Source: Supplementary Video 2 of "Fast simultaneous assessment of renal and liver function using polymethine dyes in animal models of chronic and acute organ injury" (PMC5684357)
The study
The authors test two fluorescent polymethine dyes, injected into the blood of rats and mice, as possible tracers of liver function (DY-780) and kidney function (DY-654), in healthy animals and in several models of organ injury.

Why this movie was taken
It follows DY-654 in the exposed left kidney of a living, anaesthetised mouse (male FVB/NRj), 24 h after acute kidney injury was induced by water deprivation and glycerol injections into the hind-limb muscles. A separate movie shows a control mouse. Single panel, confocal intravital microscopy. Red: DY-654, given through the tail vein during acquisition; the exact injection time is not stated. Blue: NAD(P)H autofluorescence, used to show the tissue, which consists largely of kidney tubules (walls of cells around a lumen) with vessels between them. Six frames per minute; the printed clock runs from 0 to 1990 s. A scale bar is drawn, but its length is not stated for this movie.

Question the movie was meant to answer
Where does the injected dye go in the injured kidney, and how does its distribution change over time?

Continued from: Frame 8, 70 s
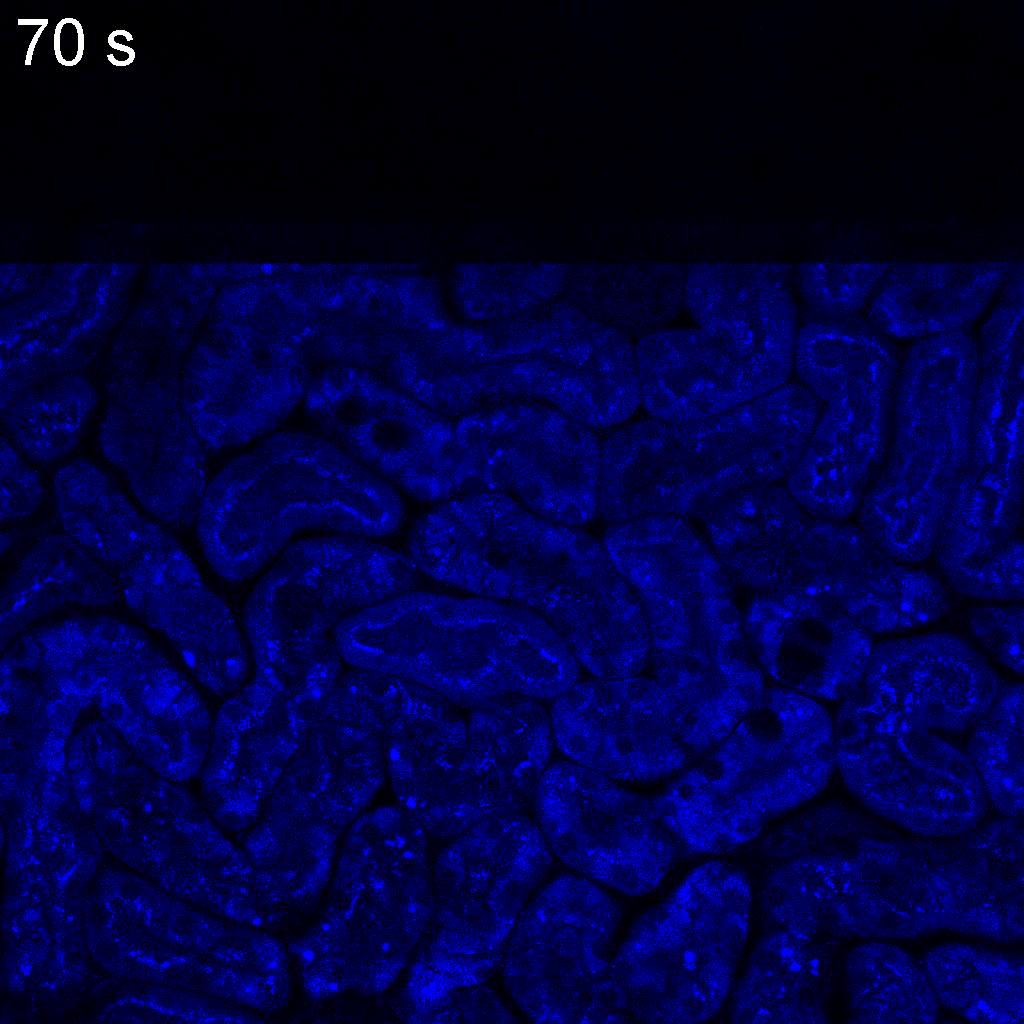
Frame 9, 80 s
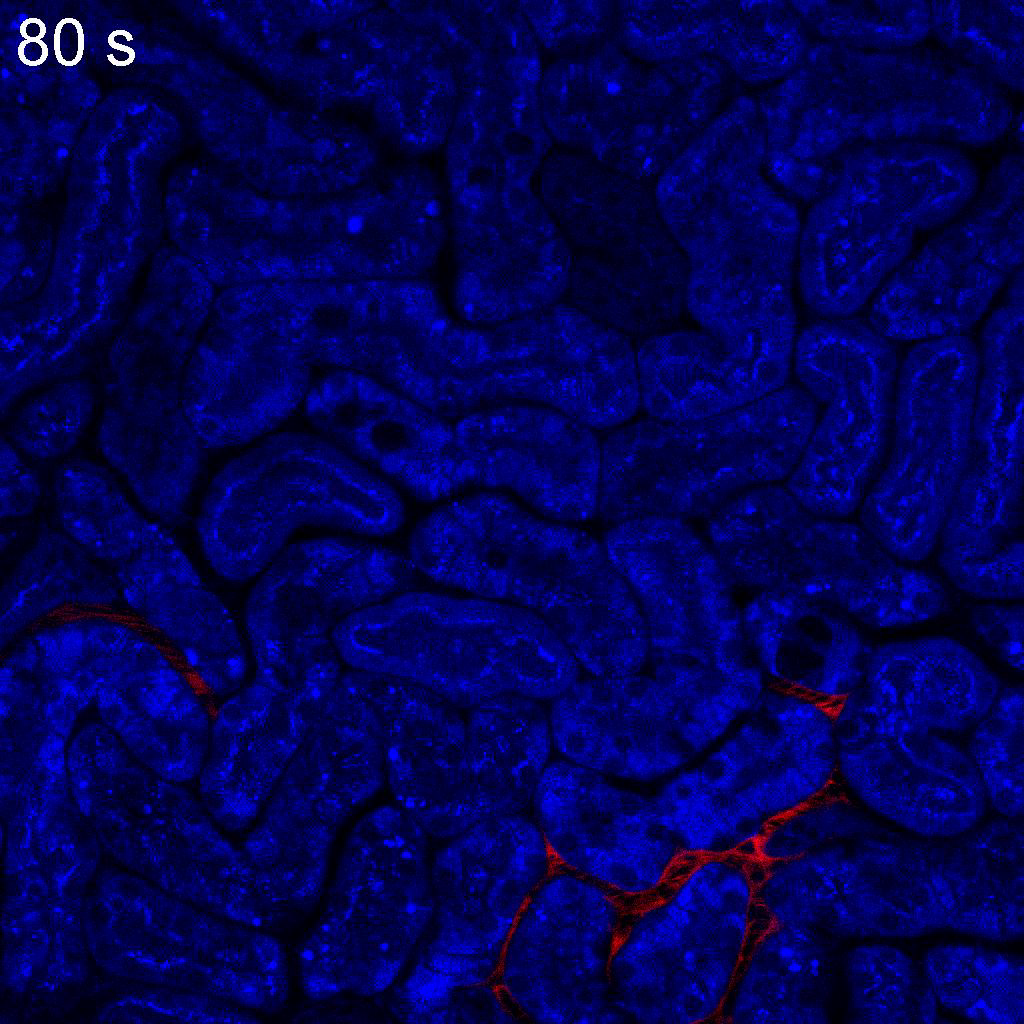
DY-654 has reached the kidney's blood supply and is filling some of the peritubular capillaries. It outlines a branching network around several tubules in the lower part of the field, plus one curved vessel on the opposite side. Dark streaks and small dark gaps inside these vessels are probably blood cells excluding the plasma dye as they pass, which suggests that blood is flowing.

Filling is uneven: neighbouring seams remain dark even at the same scan level. Some branches may simply be fed later, or injury may have slowed or blocked their flow. The dye-free upper field is weaker evidence, because it was probably scanned first, before the bolus arrived.

No dye is recognisable in lumens or epithelium, so filtration and uptake have yet to show here. Arrival within 10 s of a dye-free view supports a recent injection. The nearly dark tubule seen at baseline is still dim, so its low NAD(P)H is a lasting feature.

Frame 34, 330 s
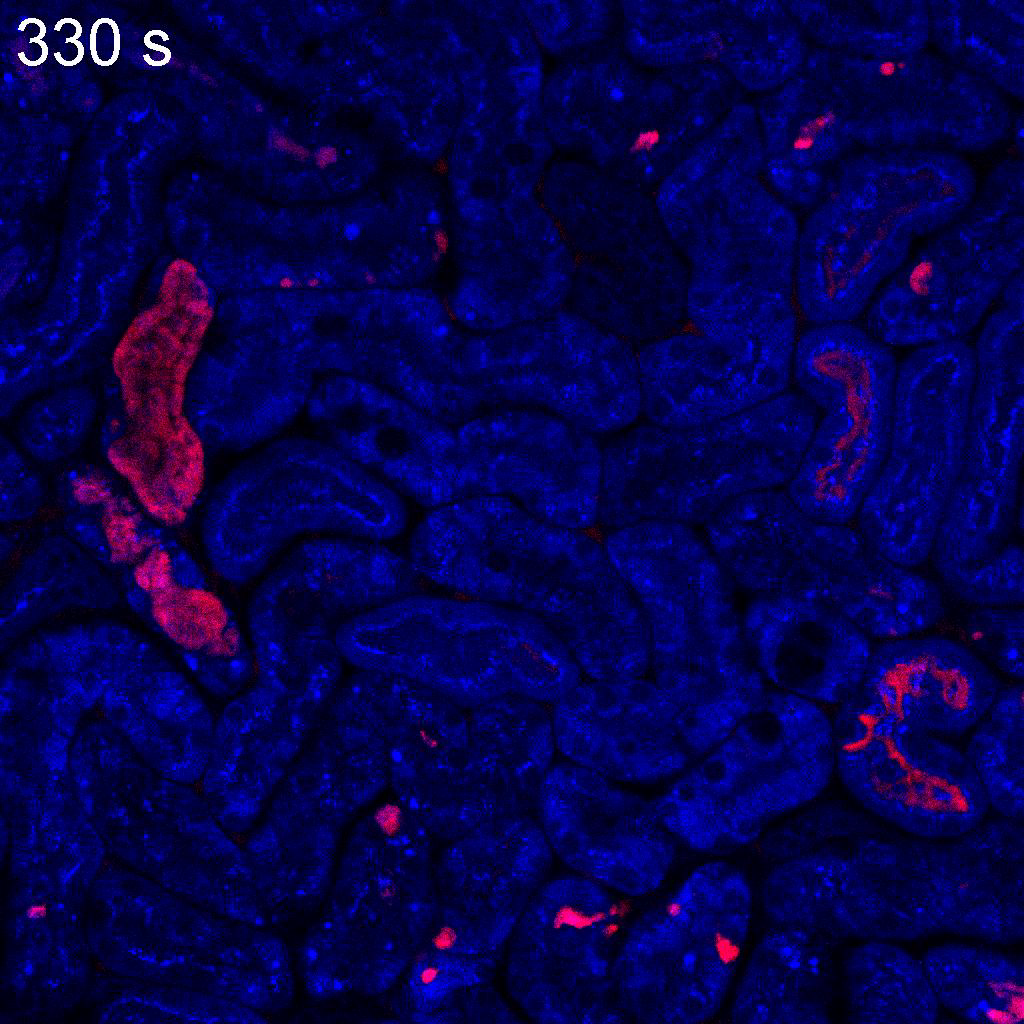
The injured kidney receives DY-654 in repeated, weakening capillary pulses and moves it into selected tubules. The first pass lights more capillaries at 90 s, then drops to below a tenth of its peak by 120 s. The capillaries fill again at 130–140 s, including some that had stayed dark, and more weakly near 180–190 and 240 s. The seams between tubules widen at several of these moments, so perfusion of this patch probably fluctuates, although staged injection or a slight focal shift could contribute. Afterwards only faint traces remain.

Small intratubular deposits appear from 90 s, then dye enters larger lumens, implying that some glomeruli still filter. The upper of two curved tubules fills at 200 s and largely empties at 240 s, just as the lower one fills, suggesting a slug of filtrate passing from one to the other. The C-shaped tubule instead brightens until about 300 s and stays bright, suggesting sluggish flow, obstruction or binding to debris or brush border.

Two neighbouring tubules accumulate dye steadily from about 130–140 s, as the capillaries refill. In the NAD(P)H-poor one, staining starts along the outer rim of one end and comes to fill almost the whole profile, probably marking dead, leaky epithelium or a cast; the other holds lumpy, cast-like masses. The other nearly dark tubule stays mostly unstained, so low NAD(P)H alone does not predict retention. Most epithelium shows no diffuse uptake.

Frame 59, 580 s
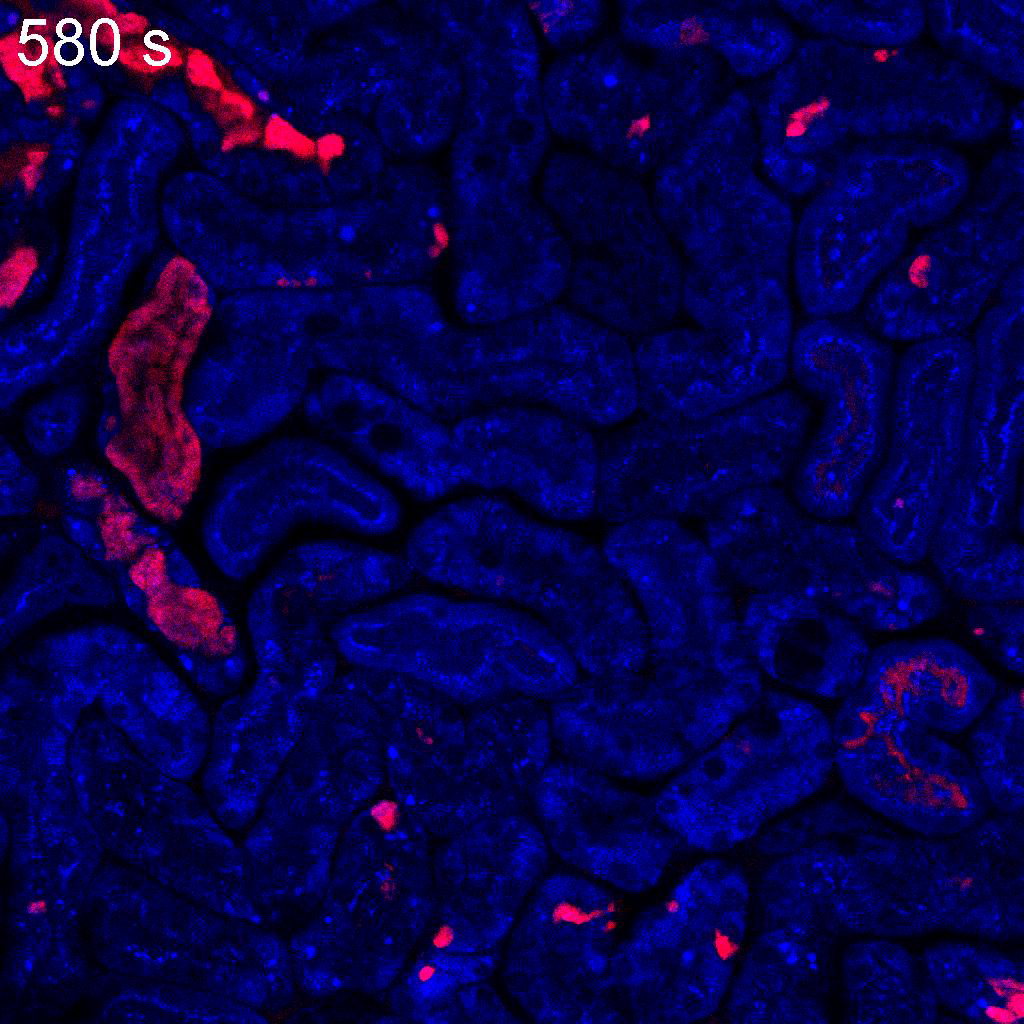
The injured kidney is clearing dye slowly from its open lumens, but one local group of tubules suddenly fills late. The last faint capillary traces have almost gone, so little new dye is probably being filtered. The two curved tubules with apical staining lose much of it, and the C-shaped one dims gradually to little more than half of its peak, which favours delay over permanent trapping for at least part of its dye.

The NAD(P)H-poor tubule and its lumpy neighbour peak near 430–450 s and barely change otherwise, which fits dye bound to dead cells or casts.

At 570–580 s an elongated profile and several nearby ones brighten strongly, where weak deposits had strengthened only slightly before. Capillaries elsewhere show no new pulse, so a second injection is unlikely. Probably a delayed slug of concentrated filtrate has reached connected, perhaps distal, segments, possibly after a blockage gave way. Sudden local leakage into damaged tubules is less likely but cannot be excluded.

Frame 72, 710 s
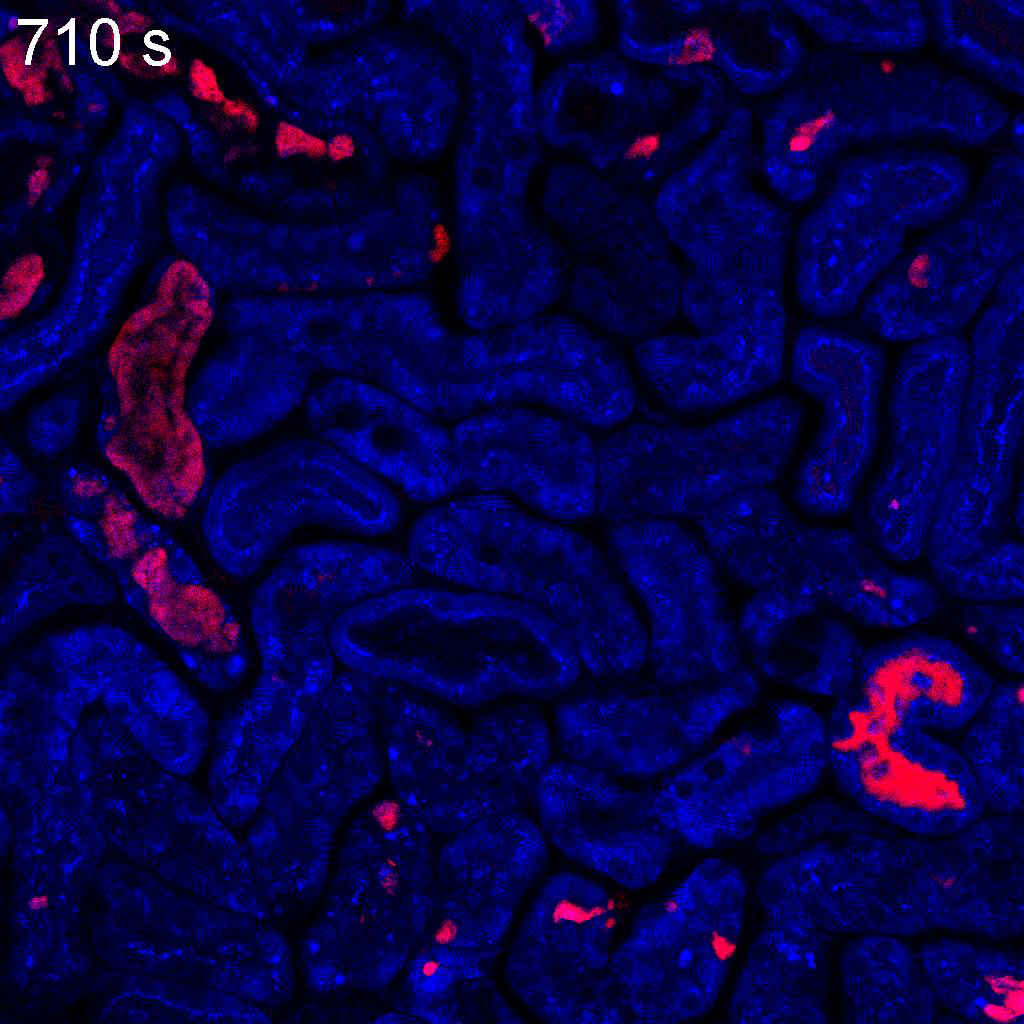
Fluid is moving through this injured kidney in separate pulses, tubule by tubule. By 600 s dye fills the core of the spindle-shaped central tubule, then fades; by 690 s its lumen is open and dye-free. Two profiles near the top edge light up around 620 s and fade, and one of them also opens a dark lumen. Dye-free fluid is probably pushing out older filtrate and distending lumens that were collapsed or loosely plugged.

The C-shaped tubule refills abruptly: its upper arm is bright at 690 s and both arms by 710 s, suggesting flow in that direction around rounded, unstained bodies, perhaps shed cells or debris. The gradual clearing I described at 580 s was therefore only a lull.

Capillaries show no new pulse, so this dye was probably delayed upstream and released intermittently. The late-filled group has partly cleared, while the NAD(P)H-poor tubule and its lumpy neighbour stay stained, supporting binding there.

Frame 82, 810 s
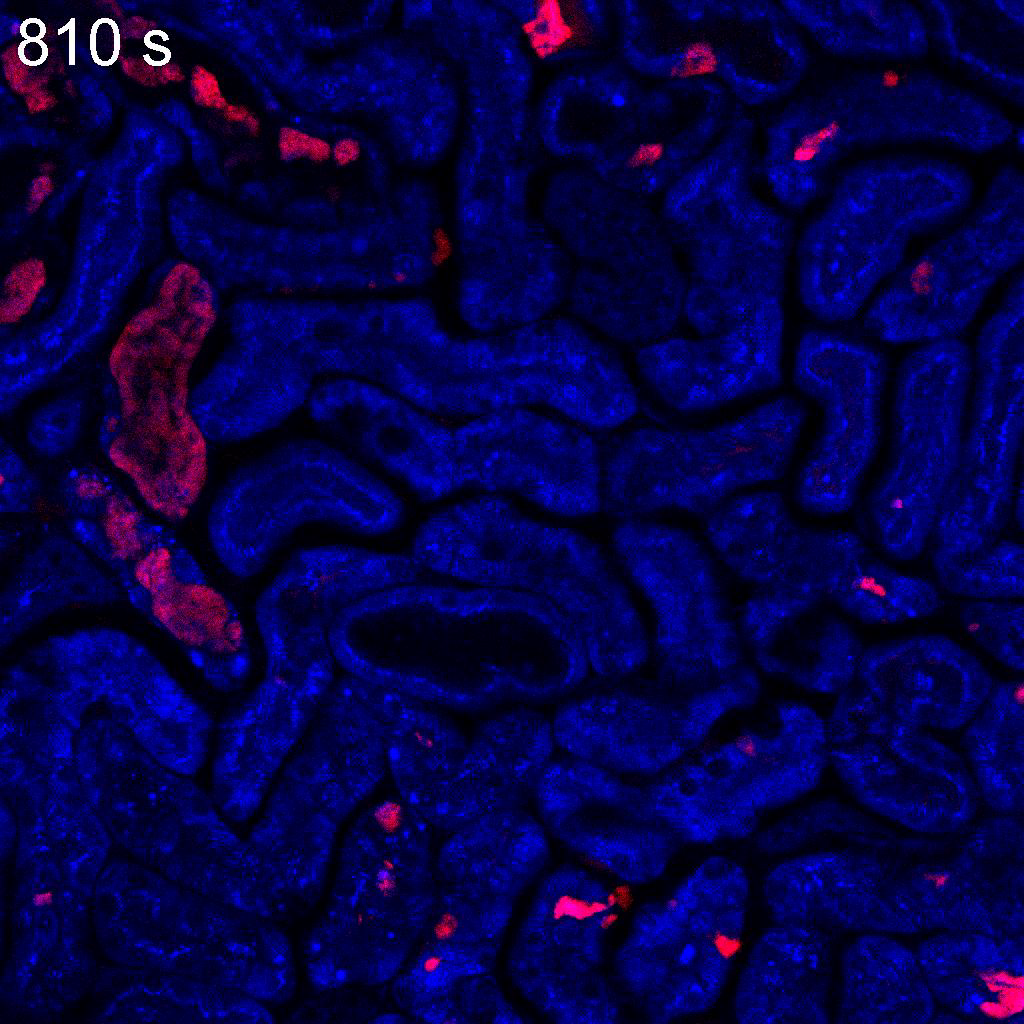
The injured kidney now flushes the C-shaped tubule, showing that this nephron still carries fluid. Its dye drops steeply from 710 to 740 s, then leaves a faint tail that is nearly gone by 810 s. Both arms dim together without a sharp trailing edge, so dye-free fluid is probably mixing with and diluting the old filtrate. The wall keeps its NAD(P)H and apical line and is left unstained, arguing against uptake or leakage there. The binding to debris or brush border I proposed at 330 s now looks unlikely for this tubule.

A tubule at the top edge behaves differently: a pulse fills it by 730 s and its surrounding lumen soon fades, but a bright lump with dark holes remains, probably dye caught on debris or a cast. The spindle-shaped tubule's dye-free lumen looks wider and smoother, perhaps distended by fluid, although a small focal shift could contribute.

The NAD(P)H-poor tubule and its lumpy neighbour lose dye only slowly, having dimmed by about a third since their peak near 430–450 s. A mobile pool and a slowly released one therefore coexist, although bleaching may add to the dimming.

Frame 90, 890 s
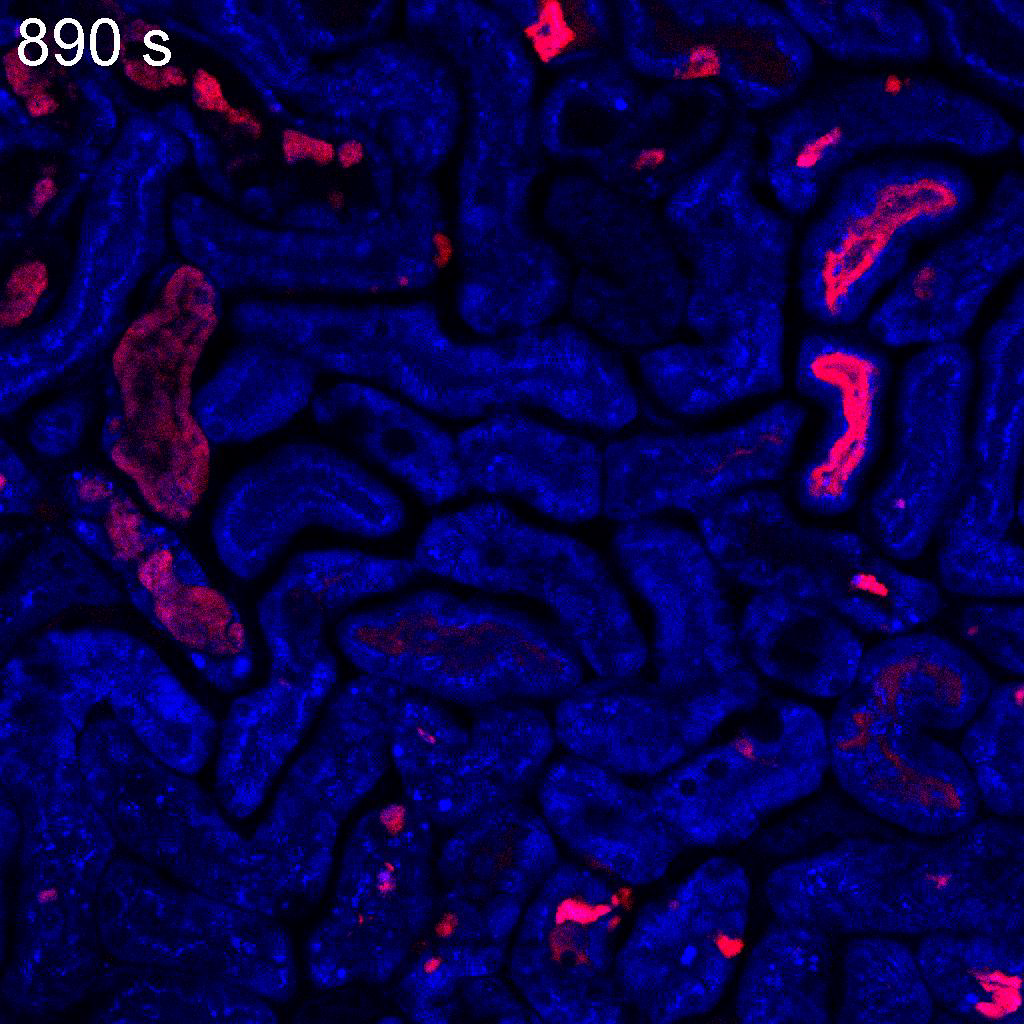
The injured kidney sends delayed dye into another set of tubules while flow through others seems to slacken. Between 820 and 840 s, two neighbouring curved tubules fill almost together, suggesting one winding nephron or a shared upstream source, and they stay bright through 890 s. DY-654 is strongest along their apical borders, with a paler core, so it probably pervades the brush-border space around dye-poor fluid or debris. Their cell bodies show no clear uptake.

The spindle-shaped tubule narrows from about 850 s, and faint dye occupies its collapsed core by 880 s. Inflow has probably dropped, letting the lumen close and water reabsorption concentrate residual dye, although a weak new pulse would look similar. The C-shaped tubule also regains faint dye after 850 s, so the flushing described at 810 s was temporary.

Capillaries show no matching pulse, again favouring intermittent upstream release. The NAD(P)H-poor tubule and its lumpy neighbour remain stained.

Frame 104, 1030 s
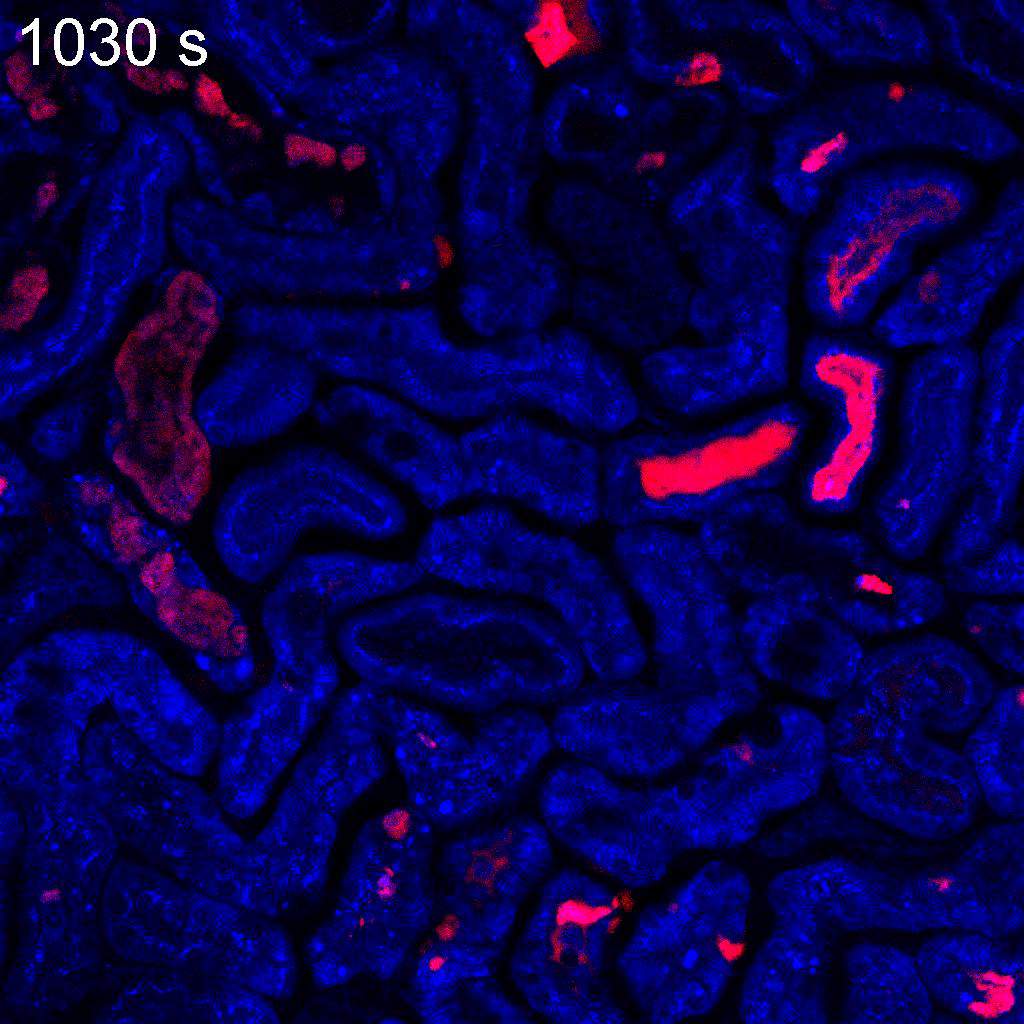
The injured kidney delivers another delayed, dye-rich pulse, this time to a tubule that had been almost closed. Through 990 s its lumen was a slit marked by a faint thread of DY-654; at 1000 s a broad, uniformly bright column occupies most of it, still tapering at the end away from the curved tubules, and it reaches that end by 1010 s. The epithelium beside the column stays unstained, so fluid probably forced the lumen open, rather than cells taking up dye. Capillaries again show no pulse.

The two curved tubules now diverge: the upper dims sharply at 940 s and only partly recovers, while the lower stays bright and its pale core fills from 930 s. This resembles their exchange at 240 s and suggests that the upper lies upstream of the lower, though it does not prove it.

The spindle-shaped tubule brightens at 900 s while nearly closed, reopens dye-free by 920 s, closes with faint dye around 990–1010 s, then reopens by 1030 s. Repeated pairing of closure with visible dye favours residual dye being concentrated as inflow falls. Nephron flow oscillates in healthy rats too, usually about every 25–67 s (PMC10713540), but the roughly 110 s between these closures is slower, so feedback oscillation alone may not explain it. The NAD(P)H-poor tubule and its lumpy neighbour are still stained, though fading.

